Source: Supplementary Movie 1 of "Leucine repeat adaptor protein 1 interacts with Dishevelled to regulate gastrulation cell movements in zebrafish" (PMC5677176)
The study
The authors made zebrafish mutants lacking both maternal and zygotic lurap1, and use live imaging and cell tracing to test whether this gene has a role in cell movements during gastrulation, and how it relates to Wnt/planar cell polarity signalling.

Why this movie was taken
It is the wild-type reference for the tracking of lateral cells, to be set beside a mutant movie. A living, untreated wild-type embryo at about 90% epiboly, mounted in agarose, is filmed by differential interference contrast (grey, no fluorescence). Single panel; anterior is up and the notochord is on the right, labelled in the first frame, with a dashed line at its edge. Coloured dots were added by the authors on 20 randomly selected cells, and coloured lines trace their paths; the colours only tell cells apart. Recording lasted 30 min; the methods give 15 or 30 s between images without saying which applies here. No clock or scale bar is printed.

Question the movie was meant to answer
How do individual lateral cells move relative to the notochord in a normal embryo: in what direction, how far, and along what kind of path?

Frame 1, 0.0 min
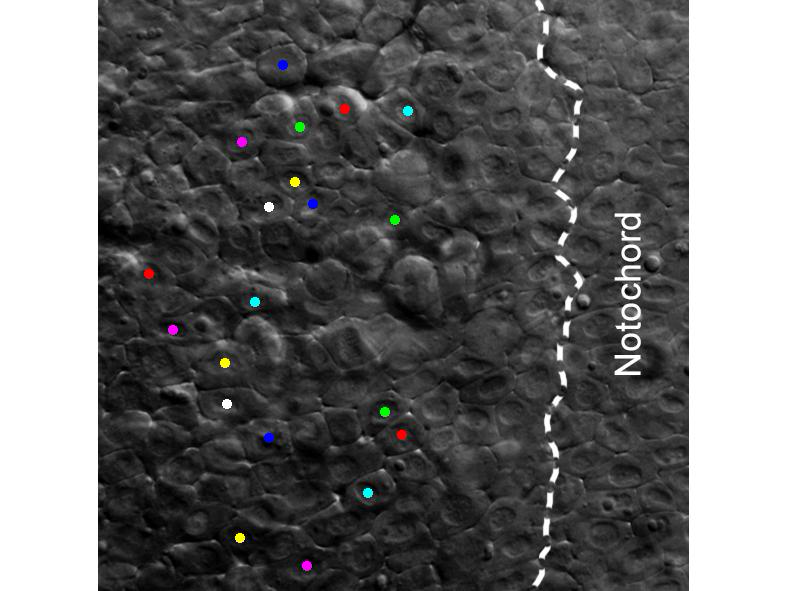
This is the dorsolateral side of a late zebrafish gastrula, where mesoderm lateral to the notochord is still being gathered toward the midline. By this stage, as known from other work, lateral mesodermal cells migrate dorsally (convergence), while cells nearer the axis elongate mediolaterally and intercalate, so the tissue narrows and lengthens from head to tail (extension). Wnt/planar cell polarity signalling aligns cell shape and protrusions with the mediolateral axis, making movement efficient. The study asks whether the adaptor Lurap1 contributes to this; these wild-type tracks will show normal direction, distance and straightness.

Refractive differences at membranes and nuclei outline the cells without a label. Next to the notochord, they form a closely packed, nearly continuous sheet, and many are somewhat wider across the axis than along it, consistent with mediolateral polarization. Farther lateral, the tissue is less uniform, with rounded, bulging cells and irregular outlines among the flatter ones. Some of these may be rounding for division or lie at another depth; one frame cannot tell. The notochord border is already distinct but follows a wavy line of cell edges, so the boundary has not straightened. All 20 tracked cells lie lateral to it at varied distances, and no motion can be judged yet.

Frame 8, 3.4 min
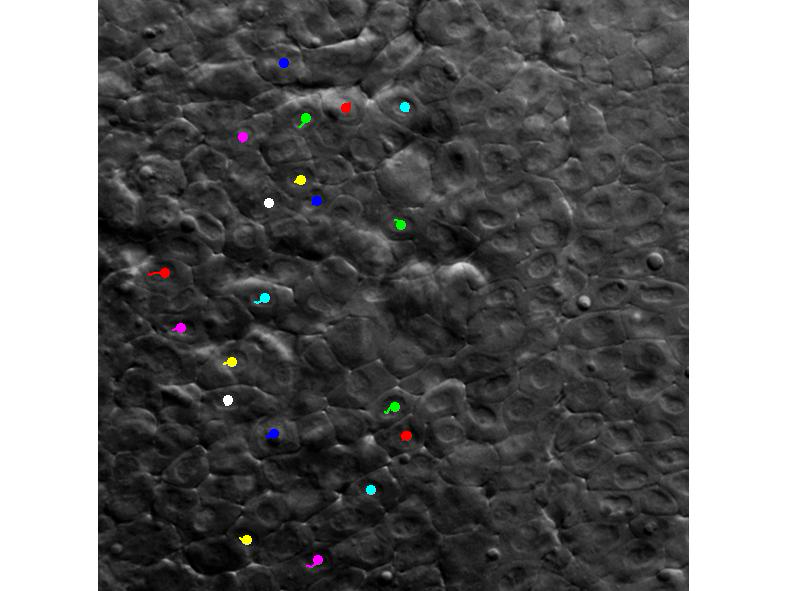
Convergence is under way but uneven: most tracked cells have begun moving medially, toward the notochord, many with a slight anterior component. The most lateral cell has gone farthest, about two-fifths of a cell diameter along an almost straight path, while several anterior cells have barely moved and one has drifted slightly away from the midline. Refractile bodies in the notochord hardly shift, so embryo drift cannot explain the medial steps. The stillness of the first 1.5 min is only a held, labelled opening image, so all of this movement took place in about 2 min and shows no start-up lag.

Neighbouring cells generally stay together while advancing, which fits movement as a cohesive group, though rearrangement may need longer to show. Probably, polarized protrusions and adhesion to neighbours supply traction; neither is resolved here. The two bulging cells between the tracked cells and the notochord change outline within half a minute, and a cell beside a posterior tracked pair swells into a lobe. Such speed suggests blebbing or cortical contraction, although changing depth could contribute.

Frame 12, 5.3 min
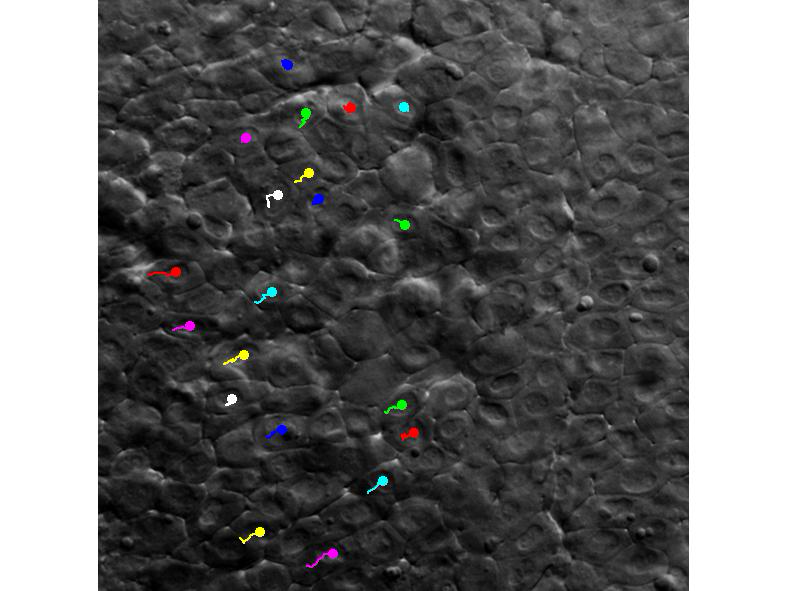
Convergence now involves most of the tracked cells, with a regional bias: posterior cells advance fastest, medially and somewhat anteriorly, while the most anterior ones still hardly move. The posteriormost tracked cell covers about two-fifths of a cell width in about 2 min, and a neighbour that had been almost still now moves nearly as fast. Notochord cells scarcely shift medially, so this remains movement relative to the axis. They do part along it, anterior ones edging anteriorly and posterior ones posteriorly by about a tenth of a cell width each, so the notochord has begun to extend while the lateral cells mainly converge. The most lateral tracked cell has reached roughly two-thirds of a cell width, still almost straight.

Other paths are stepwise. One anterior cell moves anteriorly, then turns toward the notochord, probably because local contacts deflect it before its medial bias dominates. The adjacent posterior pair stays together, so cohesion persists and no intercalation shows among tracked cells. A dome beside a mid-lateral tracked cell flattens and reveals its nucleus, without dividing, which favours reversible bulging or a depth change over mitotic rounding.

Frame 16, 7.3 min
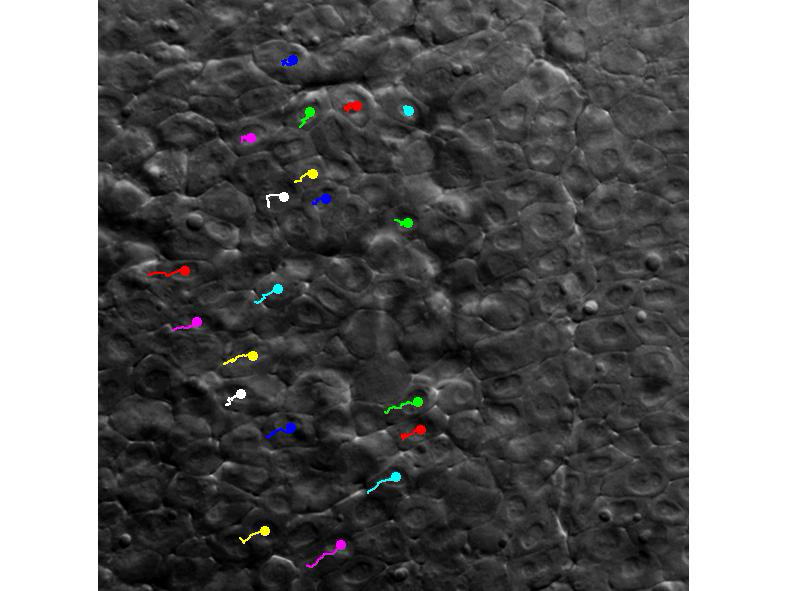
Convergence is now spreading into the anterior tracked cells, which had barely moved: most edge medially by about a tenth of a cell width. The notochord at their own level does not shift medially, so drift need not be invoked, although a body farther back on the notochord border moves almost as far. Posterior cells clearly outpace that body, and the posteriormost also climbs anteriorly, combining convergence with movement along the axis.

The posterior pair I described as moving together is starting to shear: the more anterior cell travels about twice as far as its neighbour and draws almost level with it mediolaterally. They remain close, so this is unequal advance within a cohesive tissue, probably with contacts being remodelled; no cell has yet wedged between others.

Just anterior to this pair, a large smooth cell without a visible nucleus develops a faint line running along the head-to-tail axis. This could be a metaphase plate, which would predict mediolateral division, but an overlying cell edge could look the same.

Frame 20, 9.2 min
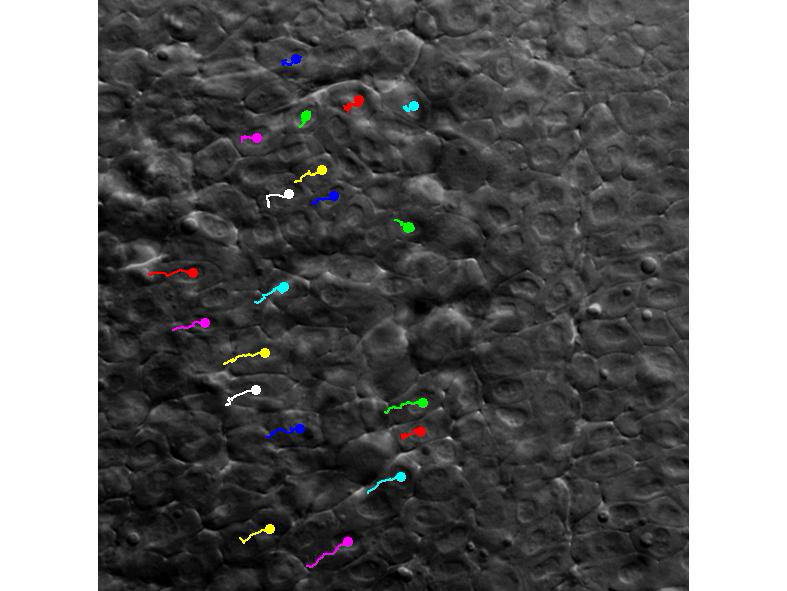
Convergence continues, but the lead has passed to mid-lateral cells while those nearer the notochord in the posterior half slow. The mid-lateral cell that had lagged its anterior neighbour now advances farthest, about two-fifths of a cell width, and straightens its course toward the midline. In the medial pair, the more posterior cell stalls, letting its neighbour draw level and barely pass it. Faster movement behind slower cells should crowd the tissue mediolaterally, a situation that favours intercalation, although none is visible.

The notochord is narrowing at the same time: a refractile body at its border moves medially by about a tenth of a cell width, while a larger one deeper inside moves as far the other way. The border is thus a retreating target, and small reversals or slow steps among anterior cells deserve little weight.

Medial to a mid-lateral tracked cell, an oval cell becomes longer and narrower across the axis, consistent with mediolateral polarization, though focus may contribute.

The suspected metaphase line now looks like the cell's medial edge: it never separates into two plates. A second rounded cell swells into view beside it, so bulging or a depth change is likelier than division, which remains unproven.

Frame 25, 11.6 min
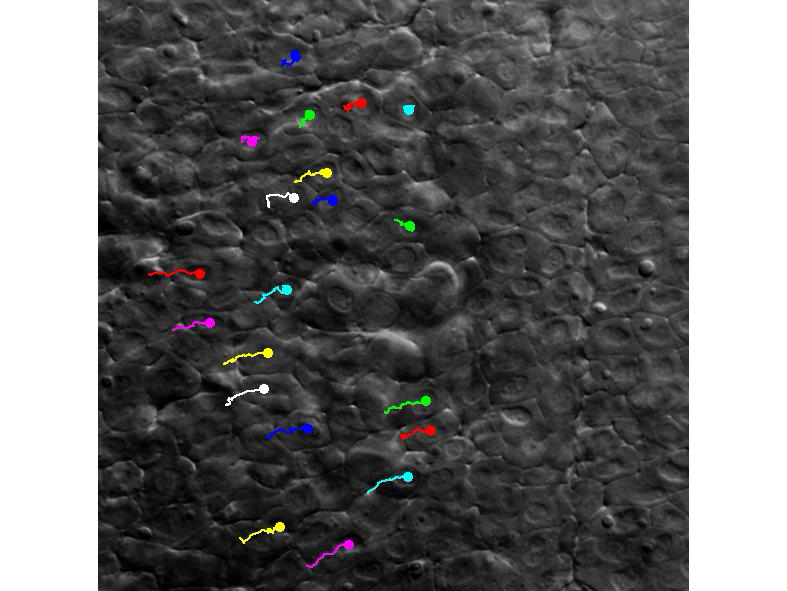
Convergence continues more slowly, and the posterior half carries most of it. Several posterior cells advance about a quarter of a cell width toward the notochord, clearly more than most notochord landmarks shift, while the posteriormost tracked cell, an early leader, almost stops. In the medial pair, the stalled cell resumes and moves ahead of its neighbour, so their earlier change in order reflected alternating, stepwise advance rather than lasting rearrangement. Probably each cell's traction and resistance from its neighbours fluctuate while the medial bias persists. Anterior cells make little net progress, and several slip posteriorly. The notochord at their level creeps anteriorly instead, while its posterior part moves posteriorly, so the notochord goes on lengthening and the slips are local rather than drift.

The two bulging cells anterior to this pair lose their rounded profiles: one subsides, and the former metaphase suspect flattens into a wider, mediolaterally extended shape without dividing. Another dome swells just anterior to them and persists. This further favours reversible bulging or depth change over mitosis, although focus may contribute. No cell visibly wedges between others.

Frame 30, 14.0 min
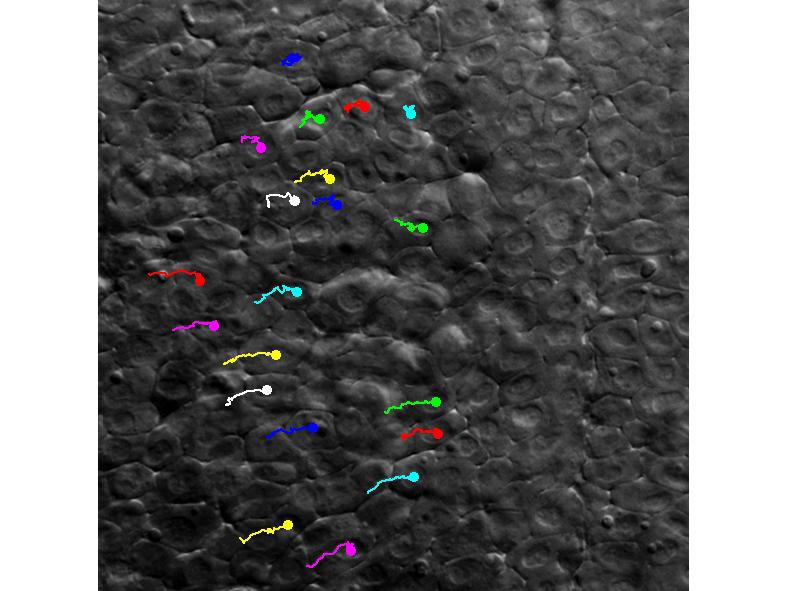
Convergence continues at a modest pace, but the cells carrying it have changed. The anterior half now contributes: a medial cell that had moved little goes farthest, about a third of a cell width toward the notochord, and two more lateral anterior cells also step medially. These moves exceed the shift of notochord bodies, so they are more than drift. Meanwhile the most lateral cell, an early leader, stops advancing and turns posteriorly, as does the posteriormost cell. Small posterior shifts in other anterior cells run against the adjacent notochord, which still creeps anteriorly, so they are probably local slips. Pauses and turns thus break up a persistent medial bias, probably as traction and neighbour resistance vary. In the posterior medial pair, the lagging cell nearly catches up, so cohesion continues.

The large dome in the mid-region loses its curved rim within about a minute, while smooth, rounded cells become prominent closer to the notochord, without visible nuclei. Reversible bulging or changing depth remains likely; mitotic rounding is possible for the new ones, but no division shows.

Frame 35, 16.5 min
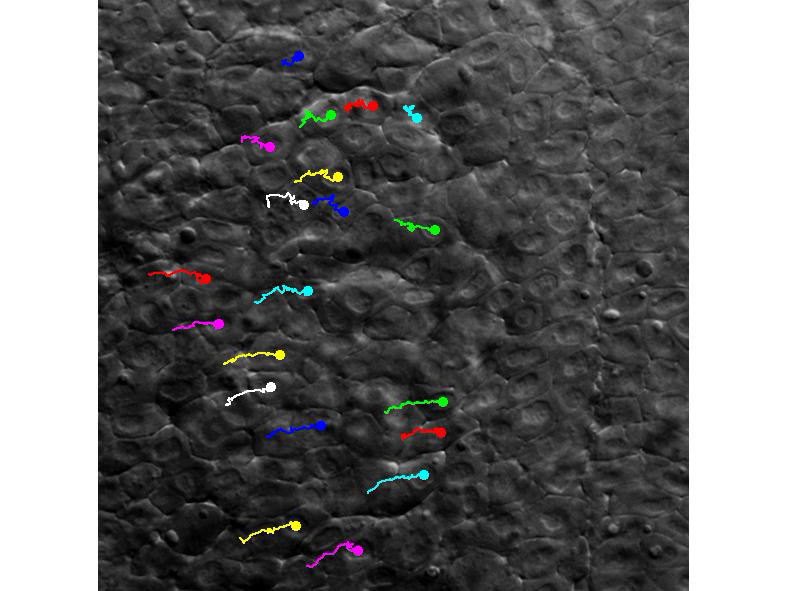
Convergence is again shared across the field: all 20 tracked cells end closer to the midline, including the most lateral and posteriormost cells, whose turns were therefore temporary. The medial anterior cell leads again, by about a third of a cell width, whereas some lateral and posterior cells barely advance. A body on the notochord border shifts the same way by about a sixth of a cell width, but bodies deeper inside stay put or move slightly back. Common drift therefore does not explain the small steps; the border is moving into the notochord, which narrows.

In the anterior group, two neighbours slip posteriorly while the cell just anterior to them does not, widening their head-to-tail spacing as all three move medially. This resembles local extension, but no cell clearly enters the gap. In the posterior medial pair, the laggard edges ahead, further supporting alternating advance.

The smooth domes nearer the notochord flatten into angular outlines, and a narrow, oblique cell appears among them. Reversible bulging or altered depth fits best; intercalation from another layer is possible, and no division is visible.

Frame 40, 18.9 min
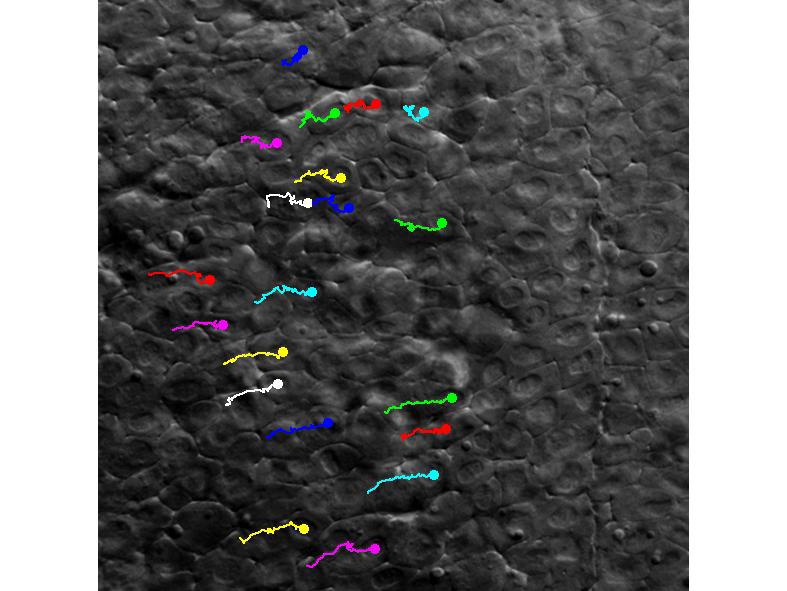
Convergence is again carried mainly by posterior cells. The posteriormost tracked cell makes the largest advance, just over two-fifths of a cell width toward the notochord, and the medial posterior cells also progress. Many anterior cells move medially by only about a tenth of a cell width, little more than notochord bodies do, so their approach is small. Several also edge anteriorly, as the notochord beside them does. Two of them reclose part of the gap I likened to local extension, which now looks more like a reversible fluctuation. The notochord's own extension is steadier: its anterior and posterior parts keep separating.

In the posterior medial pair, the more anterior cell widens its lead. It began behind its neighbour, but the order has already switched more than once, so this may be another phase of alternating advance rather than lasting rearrangement.

Just anterior to that pair, a rounded bulge with a strong rim facing the notochord grows over about a minute and is still there at the end of the interval. Cortical blebbing, or a cell rising into focus, could produce it. Medial to the anterior tracked group, two oval outlines become clearer side by side, but no chromosome separation shows, so division remains unproven.

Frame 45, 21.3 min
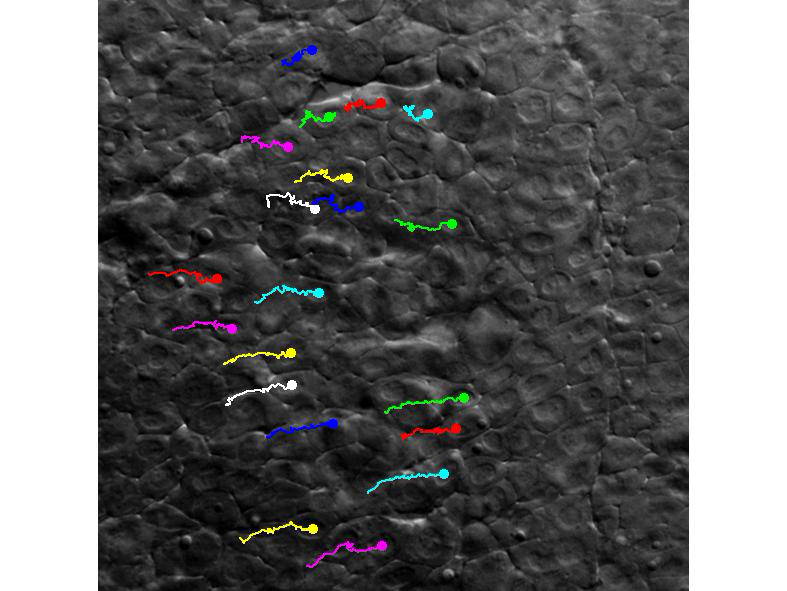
Convergence now runs through nearly the whole field. A mid-lateral cell leads, advancing about a third of a cell width toward the notochord and drawing level with its anterior neighbour, while the cell just posterior to it barely exceeds the small medial shift of notochord bodies. Both posterior medial cells progress, and the more anterior keeps its lead, although the margin shrinks again by the end.

One anterior cell steps back laterally at about 20 min and stays there, although its medial neighbour moves forward. No notochord landmark moves back with it. The step opens their spacing; probably the cell lost traction or was pulled back by its neighbours, though a shape change could shift the tracked point. Over the whole recording, the longest posterior path reaches about two cell widths, whereas the shortest anterior ones are under one.

The notochord is lengthening at about its fastest: its anterior end shifts anteriorly, and its posterior part posteriorly, by over a tenth of a cell width each.

The bulge anterior to the posterior medial pair disappears within about 1.5 min, leaving flatter, mediolaterally extended outlines. Reversible blebbing or depth change fits; no division is visible.

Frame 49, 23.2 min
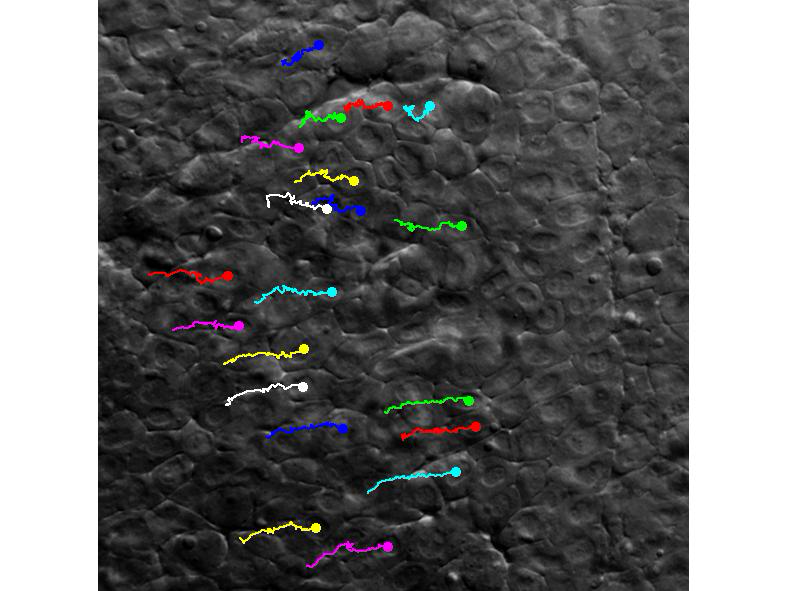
Convergence proceeds through most of the field. Many anterior and mid-lateral cells advance about a quarter to a third of a cell width toward the notochord. A body on the notochord border moves about as far as many of them, while one deeper inside hardly moves. The border thus retreats because the notochord narrows, so the lateral cells approach the midline without closing much on that edge.

In the posterior medial pair, the more posterior cell advances about half a cell width and overtakes its neighbour at about 22.7 min. This further change of order fits alternating advance, with contacts probably yielding and holding in turn. The anterior cell that stepped back also resumes its medial course and partly closes the gap ahead, so its setback was temporary. The two posteriormost cells move little.

Posterior to an anterior tracked pair, a cell domes up and then flattens within about 1.5 min without dividing, again favouring reversible bulging or depth change.

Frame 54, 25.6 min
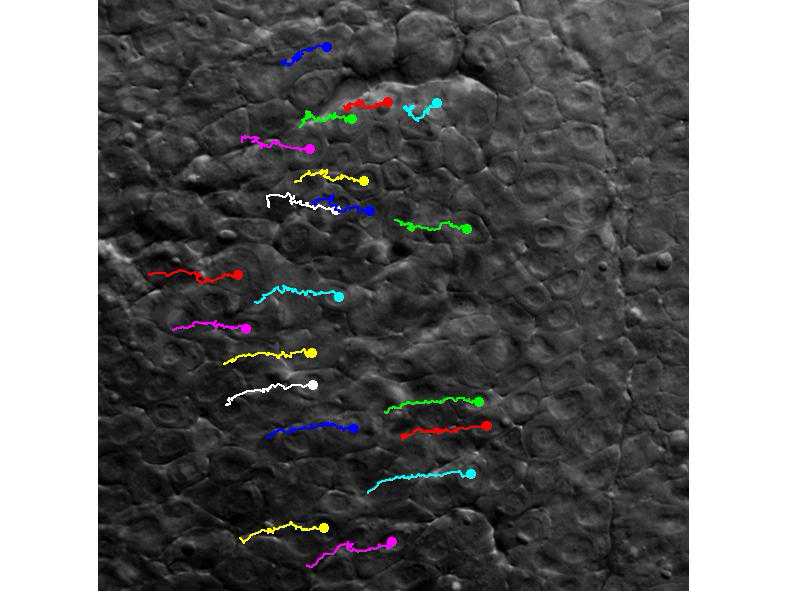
Cells keep heading toward the midline, but little of this interval closes the distance to the notochord. Most tracked cells advance about a quarter of a cell width, and beside the mid-level cells the notochord edge and a body inside it shift medially almost as far, so this stretch moves nearly as a block and its flank does not narrow further. The anterior notochord hardly shifts, however, so drift of the whole embryo is an unlikely explanation; local bending or rolling of the axis is possible.

Differences between neighbours are more telling. The posterior cell just behind the medial pair advances farthest, by over a third of a cell width, and gains on both the pair and the notochord. The pair moves almost in step with its order unchanged, so contacts there seem to be holding for now. One anterior cell stalls throughout: its lateral neighbour closes in while its medial neighbour pulls away, probably because its traction has weakened or neighbours resist it. The posteriormost cell also lags, edging anteriorly. This local crowding and spreading could favour rearrangement, but no tracked cell changes neighbours.

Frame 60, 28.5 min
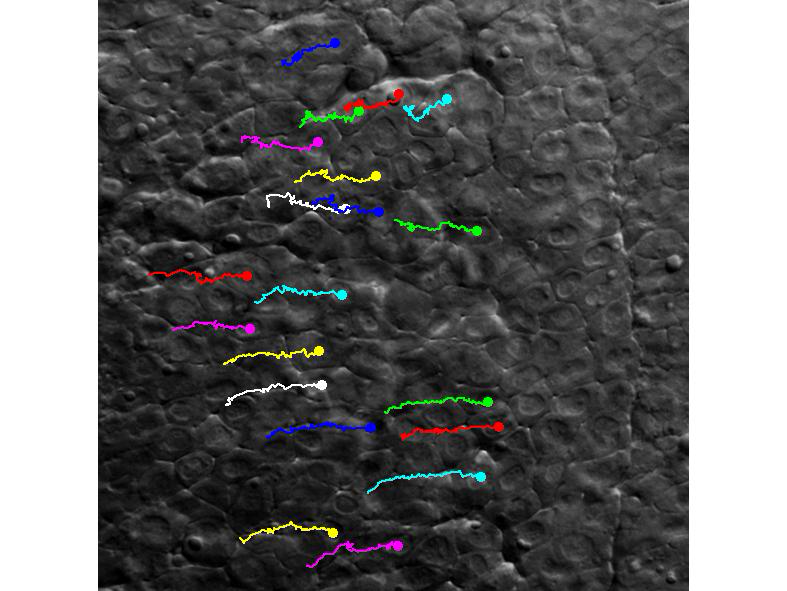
Spreading along the head-to-tail axis now reaches the tracked cells: most anterior ones move anteriorly by up to a fifth of a cell width, mostly after about 27 min, while three of the posterior ones edge posteriorly. Because they part in opposite directions around a nearly steady middle, simple embryo drift cannot explain it. The notochord is stretching the same way and has done so for most of the recording, so axial extension may be drawing on the tissue beside it, although rolling of the curved tissue could contribute. In the lateral group this is one short spell. Mediolateral intercalation probably helps, but no tracked cell visibly wedges between others.

Convergence is less secure. Most cells step medially by about as much as a notochord body. The exception is the posterior mid-lateral cell just lateral to the medial pair, which advances over two-fifths of a cell width, fastest between 26 and 27 min, and gains on both pair and notochord. Two mid-lateral cells lag behind the common shift, probably from uneven traction or neighbour resistance.

Two large domed cells at the anterior end persist until about 28 min, then one shrinks and the other flattens, without clearly dividing, again favouring reversible bulging or depth change.

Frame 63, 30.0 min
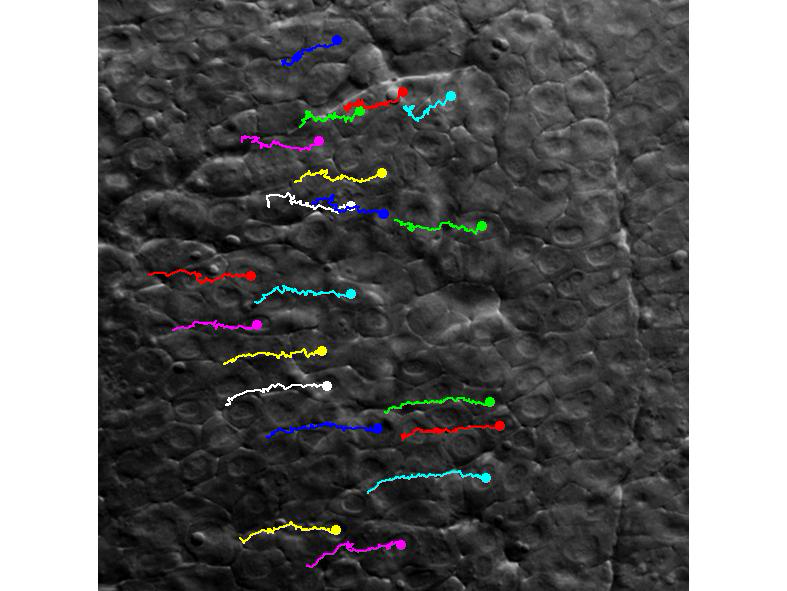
Convergence ends slowly and unevenly. Two mid-lateral cells advance about a fifth of a cell width, while the posterior medial pair nearly stops, letting its lateral neighbour gain on it. A notochord body shifts medially about as far as many tracked cells, so little approach to the notochord is certain here.

Among the tracked cells the head-to-tail spreading nearly stops, and from first to last frame their end-to-end length is almost unchanged. The notochord is different: over the recording its anterior part has moved anteriorly, and its visible posterior part posteriorly, by more than one cell width each, lengthening this stretch by roughly a quarter, while its flank has narrowed. The effect fades within a few cells lateral to the border. Extension is thus concentrated in and beside the axis, and convergence dominates farther out.

Over 30 min all 20 cells travel medially, from about one cell width anteriorly to nearly three posteriorly, although at mid and posterior levels the notochord border has retreated by over one and a half. Mid-lateral and posterior paths are smooth, except the posteriormost, and anterior ones more jagged, consistent with persistent medial polarity despite variable traction; the molecular cause is not visible.

Two cells between the mid-lateral group and the notochord bulge into view, without dividing.

